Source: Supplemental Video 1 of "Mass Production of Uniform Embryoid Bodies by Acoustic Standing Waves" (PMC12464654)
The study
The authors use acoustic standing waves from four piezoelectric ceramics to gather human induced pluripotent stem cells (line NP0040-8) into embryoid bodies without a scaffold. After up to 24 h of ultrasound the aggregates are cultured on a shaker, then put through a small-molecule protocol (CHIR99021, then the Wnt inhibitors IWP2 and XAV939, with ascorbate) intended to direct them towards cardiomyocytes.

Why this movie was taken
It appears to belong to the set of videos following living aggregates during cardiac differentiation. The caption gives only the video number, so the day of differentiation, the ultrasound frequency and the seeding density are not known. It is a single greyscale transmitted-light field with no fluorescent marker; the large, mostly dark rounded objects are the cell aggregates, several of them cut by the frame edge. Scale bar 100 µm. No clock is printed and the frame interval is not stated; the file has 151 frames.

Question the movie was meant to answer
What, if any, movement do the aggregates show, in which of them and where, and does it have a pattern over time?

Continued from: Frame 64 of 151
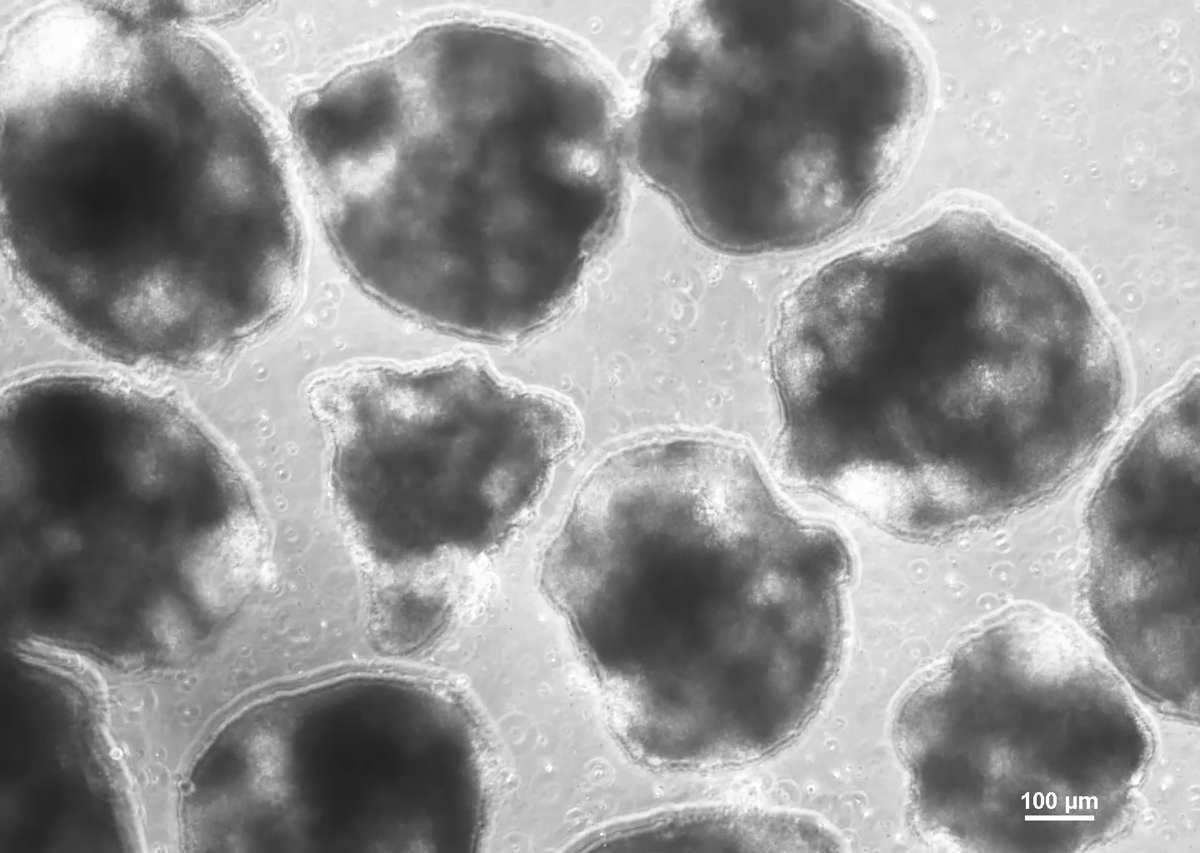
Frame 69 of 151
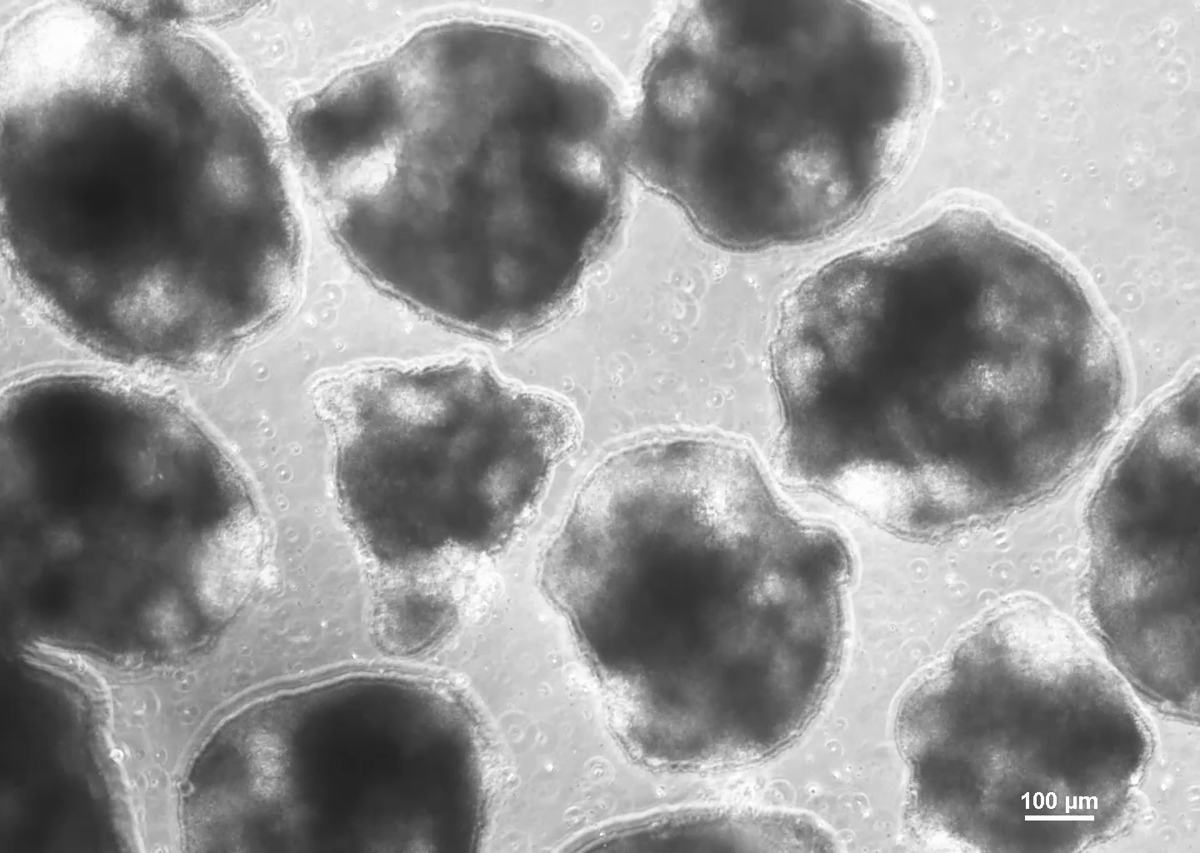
The small lobed aggregate now relaxes. From about frame 65 its left wall moves back inward by several µm, its side lobes turn granular again and the bud shifts slightly. The shape it approaches is the one it held through most of the movie so far, and it was left about ten frames ago by an abrupt internal change, so the narrow shape is rest and the broad one the contraction. A core that shortens and squeezes tissue toward the lobes and bud would explain this.

The upper-middle aggregate goes the other way: its lower-left flank has straightened and stays drawn in by about 15 µm, with its left pale patch bright, so it is holding its contraction. Its upper-right partner meanwhile recovers its left pale patch within a few frames. The touching pair therefore moves out of phase once their near-simultaneous start is past, which weakens the idea of one shared impulse.

The lower-right aggregate relaxes over the same frames: its capped wall moves back out and the pale cap spreads, ending its third cycle. The left-edge aggregate begins to recover by frame 69. The large right-hand aggregate stays at rest.

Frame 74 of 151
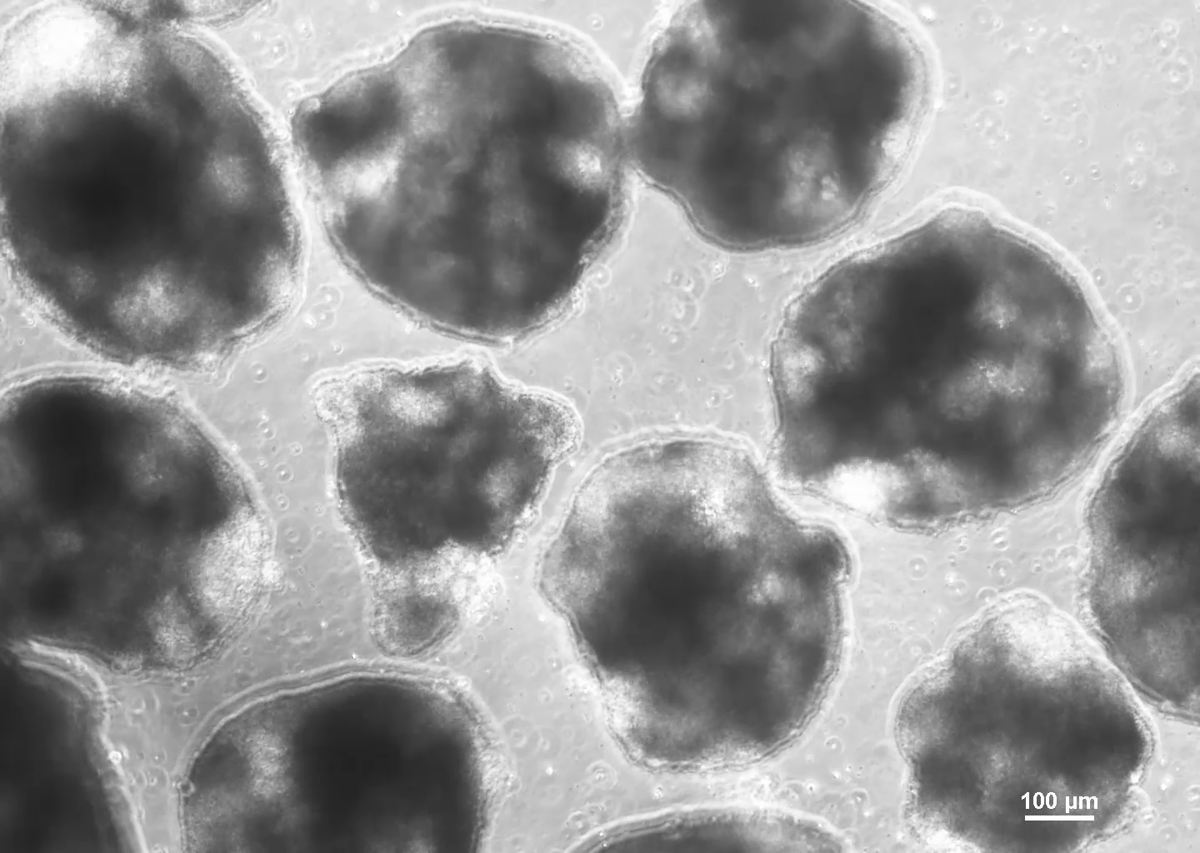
The large right-hand aggregate contracts for a third time, so its rhythm now rests on two intervals of about 27 and 28 frames. Dense tissue starts to invade its lower pale zone around frames 71-72. The lower wall then moves inward by roughly 13 µm by frame 74, while the left-side pale interior changes and the top border holds its place. The same regions shortened by frames 19 and 45, which fits a stable cardiomyocyte network fired by a slow, fairly regular pacemaker.

The upper-middle aggregate relaxes: its lower-left flank rounds and its left pale patch dims through frames 70-74, about 36 frames after its previous relaxation. Its upper-right partner is already starting another pull, its left patch beginning to dim by frame 74, so the two run at different rates despite their contact.

The left-edge aggregate completes its relaxation as its lower border moves back out. The corner aggregate beside it pulls by itself at about frame 70, on its own 16-frame cycle. The small lobed aggregate has returned to its narrow resting shape.

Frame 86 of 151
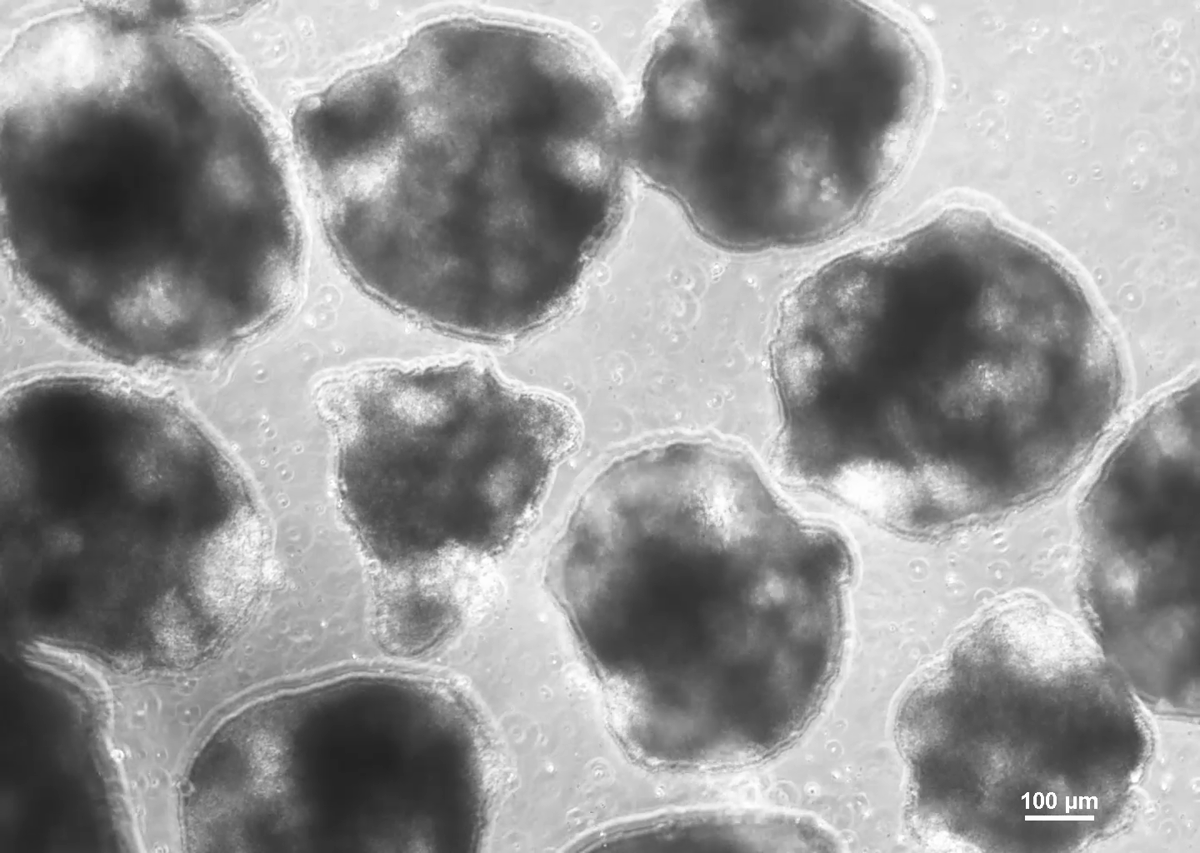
The large right-hand aggregate completes its third relaxation as its neighbours begin contracting. Its lower pale zone reopens and its lower wall moves back out, mostly by frame 80, while the left interior recovers. This repeated return to the same shape fits calcium clearance and elastic recoil in cardiomyocyte tissue.

The aggregate touching it from below contracts a third time by frame 86: its upper-left margin draws in and its granular upper zone darkens, about 30 frames after its last pull. It trails the right-hand aggregate by about 13 frames, compared with 9 and 11 before, as expected of separate pacemakers with slightly different periods. The upper-left cap dims again around frames 83-85, some 28 frames after its previous dimming.

The right-edge aggregate contracts for a third time from frames 82-84, after similar events near frames 8 and 45. Its visible flank bulges outward by roughly 10 µm and its inner pale patch brightens briefly, probably because tissue shortening elsewhere displaces this side; intervals of 37-38 frames make it one of the slowest here.

The upper-right aggregate keeps its cycle of about 12.6 frames, dimming its left patch near frames 75 and 87. The small lobed aggregate stays in its narrow resting shape.

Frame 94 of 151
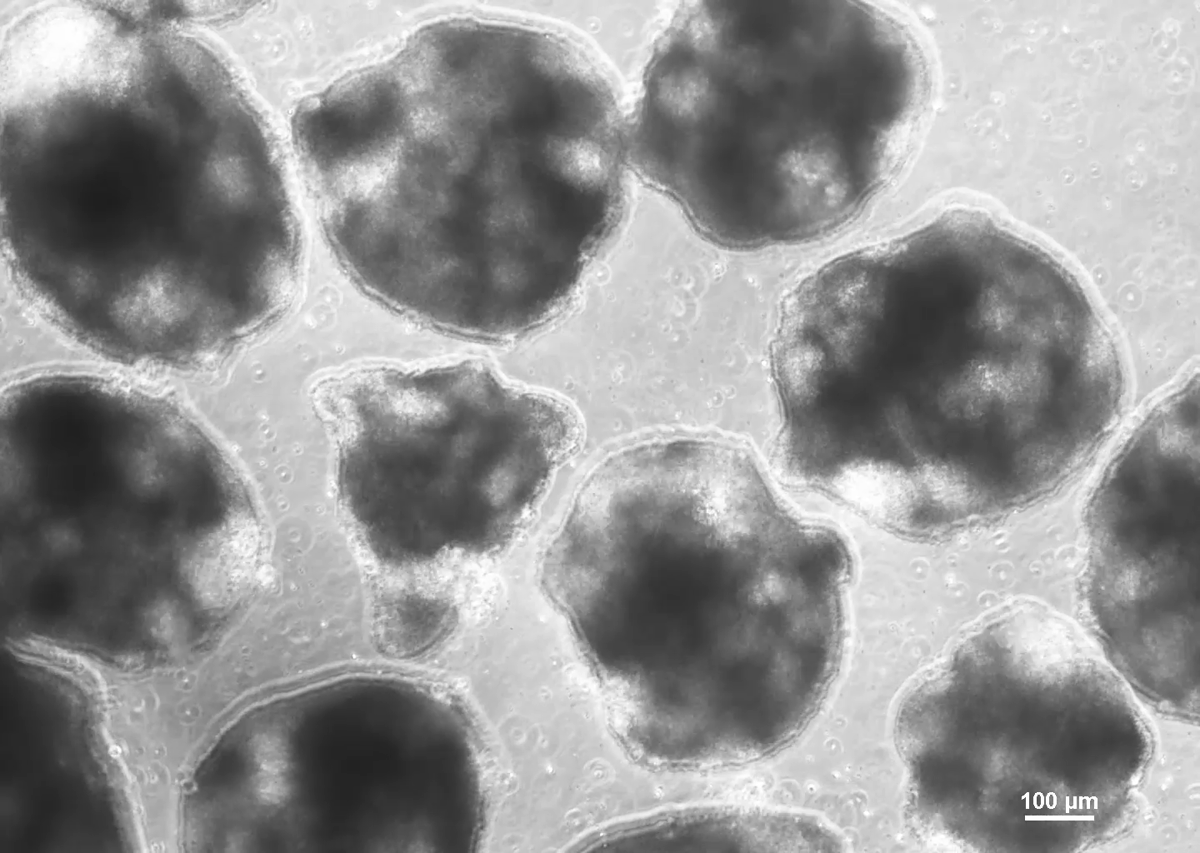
The lower-right aggregate contracts a fourth time at the same site. Its capped upper wall draws inward by about 16 µm between frames 87 and 90, with the pale cap reduced, and starts back by frame 93. All three of its intervals are close to 28 frames, so this cardiomyocyte patch has a slow but remarkably steady pacemaker.

The small lobed aggregate contracts a third time: its interior changes abruptly around frames 91-93, about 37 frames after its last onset. The left-edge aggregate's lower border draws in at frames 93-94, after similar pulls near frames 5, 34 and 63. The lower-left aggregate pulled its side wall in at frames 88-90, about 32 frames after its last pull, and is already widening again by frame 94.

Other tissue recovers. The right-edge flank moves back inward, the upper-left cap re-brightens, and the large right-hand aggregate's lower neighbour extends its upper-left margin as its granular zone clears. The large aggregate rests throughout. Steady cycles that differ from one aggregate to the next are what independent pacemakers should give.

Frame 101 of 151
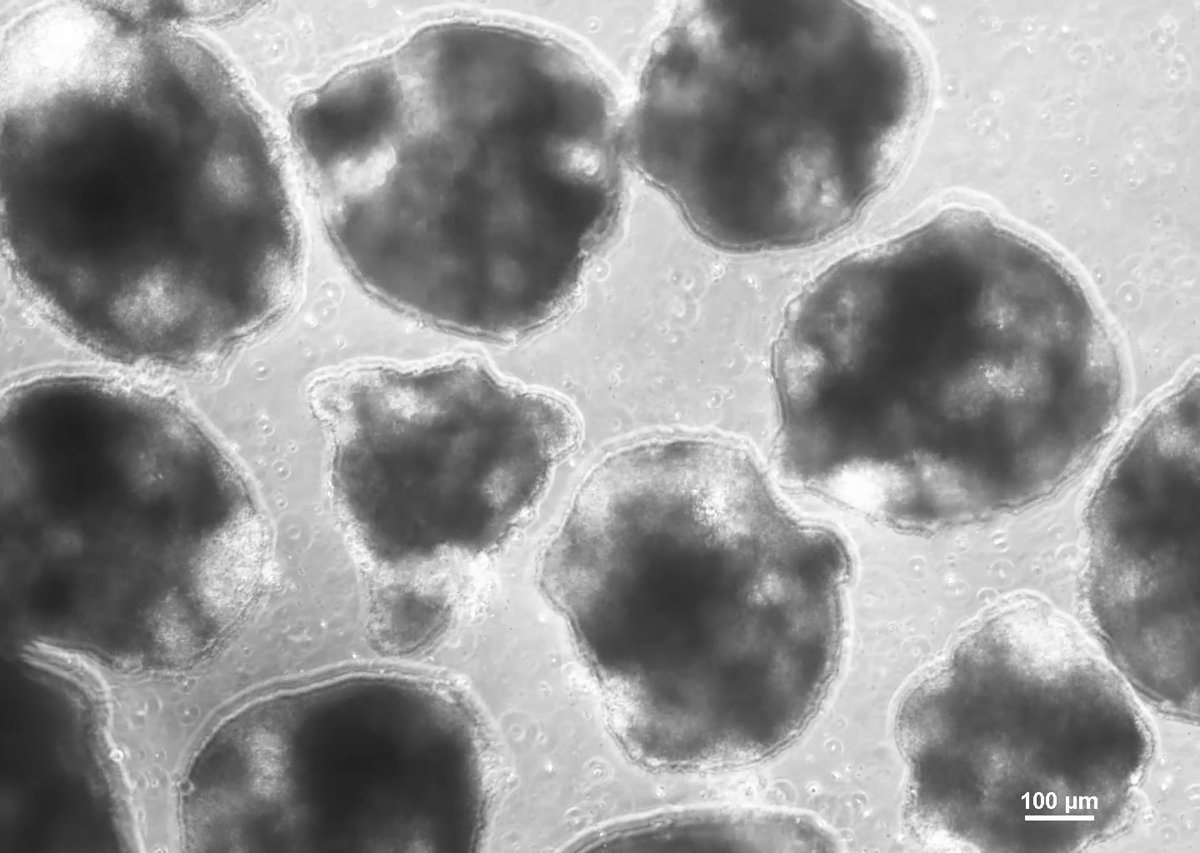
The large right-hand aggregate contracts a fourth time. It rests through frame 99, then within two frames dense tissue breaks up its lower pale zone, the left interior blurs, and the lower wall starts in, by about 6 µm so far. Onsets are now about 27, 28 and 28 frames apart, strengthening the case for a steady pacemaker driving one cardiomyocyte network.

The touching upper pair also changes around frames 100-101. The upper-middle aggregate begins a third contraction, its left pale patch brightening and becoming compact about 36 frames after its last onset, just as its upper-right partner dims its left patch. The partner does this every 12-13 frames, so only about one of its beats in three overlaps. The delay between the two has shrunk from nearly 4 frames to about 2 and now 1. Conduction should give a fixed delay, so two independent rhythms with periods close to a 3:1 ratio are more likely.

The lower-right cap spreads as its wall moves out, the left-edge aggregate regains its lower border, and the lower-left one widens, all relaxing. The small lobed aggregate's left wall drifts further outward as its contraction continues.

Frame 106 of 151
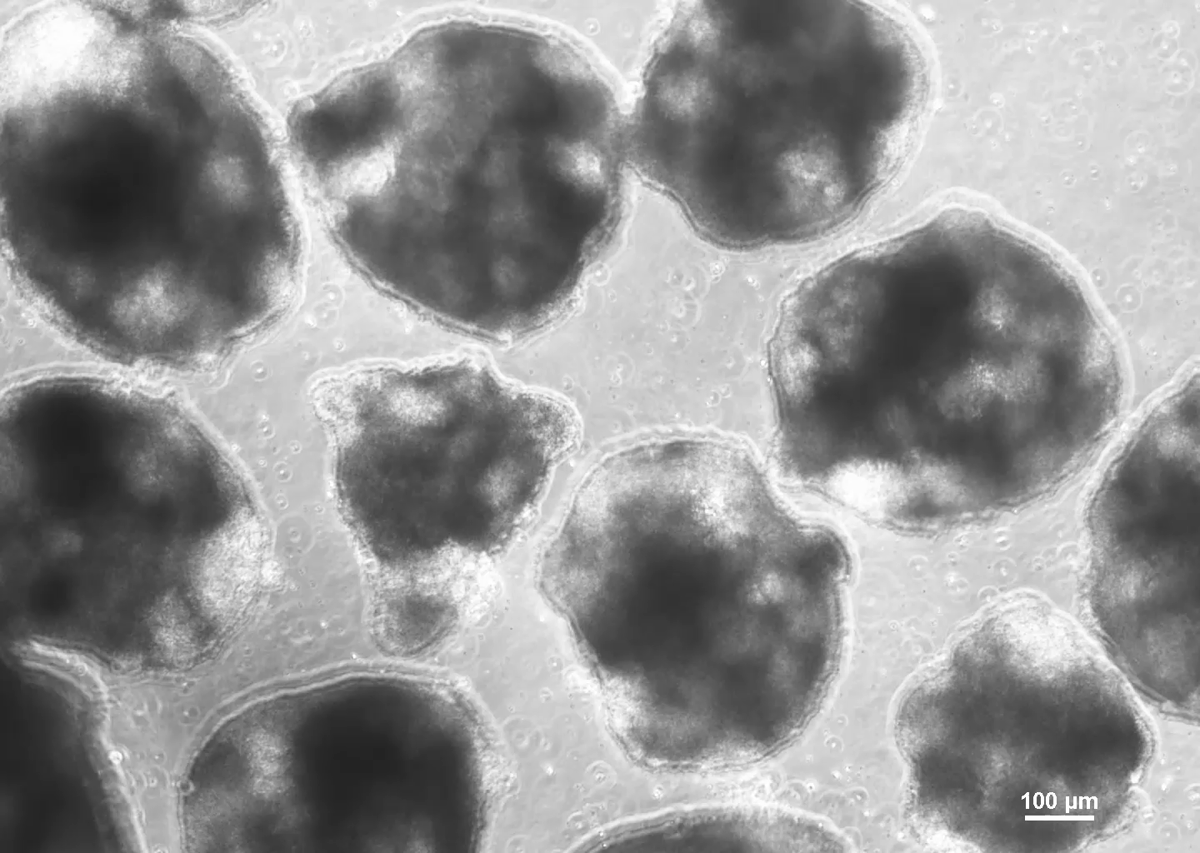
The touching upper pair separates in phase. The upper-right aggregate regains its left pale patch from about frame 104, ending its brief pull, while the upper-middle one holds its contraction: its lower-left flank is straight and drawn in by about 15 µm and its left patch stays bright. The same sequence followed their overlapping start near frame 63, so the two share a moment of onset but not a cycle. Their contact may pass on some tug, yet the movements look separately driven.

The small lobed aggregate relaxes. Its left wall moves back in by several µm around frames 103-106, its bud shifts slightly and its lobes turn granular, as they did about 37 frames earlier. It spends longer narrow than broad, so narrow is rest, and its contraction probably bunches tissue into the lobes; its cycle is slower than that of most neighbours.

The large right-hand aggregate reaches its full pull near frames 103-104 and is about halfway through its fourth relaxation by frame 106: its lower wall moves out again and its mid-left wall, bulged by the contraction, sinks back. Shortening took about three frames and a short hold followed, as expected before calcium is cleared and tension decays.

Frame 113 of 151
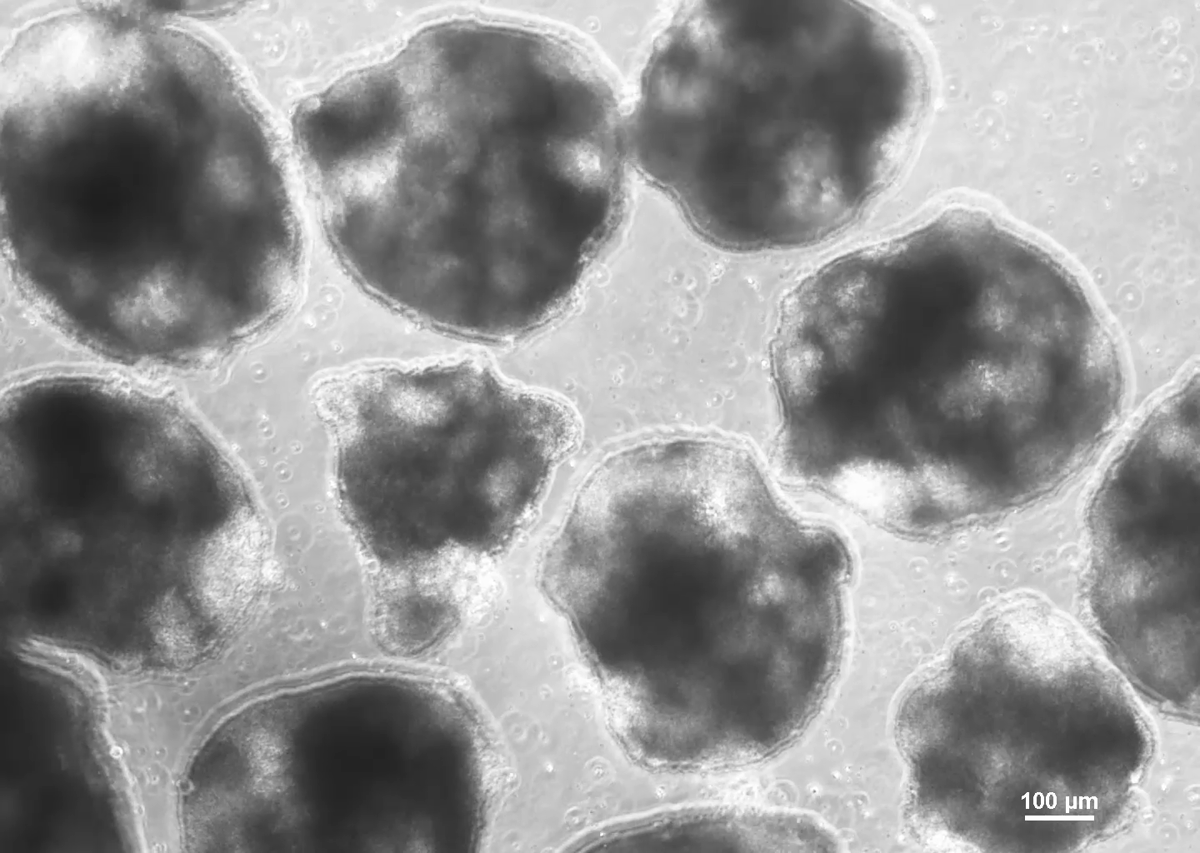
The large right-hand aggregate finishes its fourth relaxation. Its lower wall is nearly back by about frame 109, and its lower pale zone keeps clearing slowly for a few more frames as the dense tissue withdraws. Shortening took about three frames, while recovery took about five plus this slow tail, an asymmetry that fits calcium clearance and elastic recoil in cardiomyocyte tissue.

The upper-left aggregate's cap dims at frames 110-112. Earlier dimmings came near frames 28, 55 and 83, so its intervals are all about 27-28 frames, almost the same as the right-hand aggregate's. It fires about 10 frames later each time, however, and the two do not touch, so similar independent pacemakers remain the likely explanation.

The upper-middle aggregate relaxes: its lower-left flank rounds out and its left patch dims and spreads, mostly by frame 111, which again makes the rounded flank its resting shape. Its upper-right partner dims its left patch once more at frames 112-113, with no answering movement across the junction. The small lobed and lower-right aggregates stay at rest.

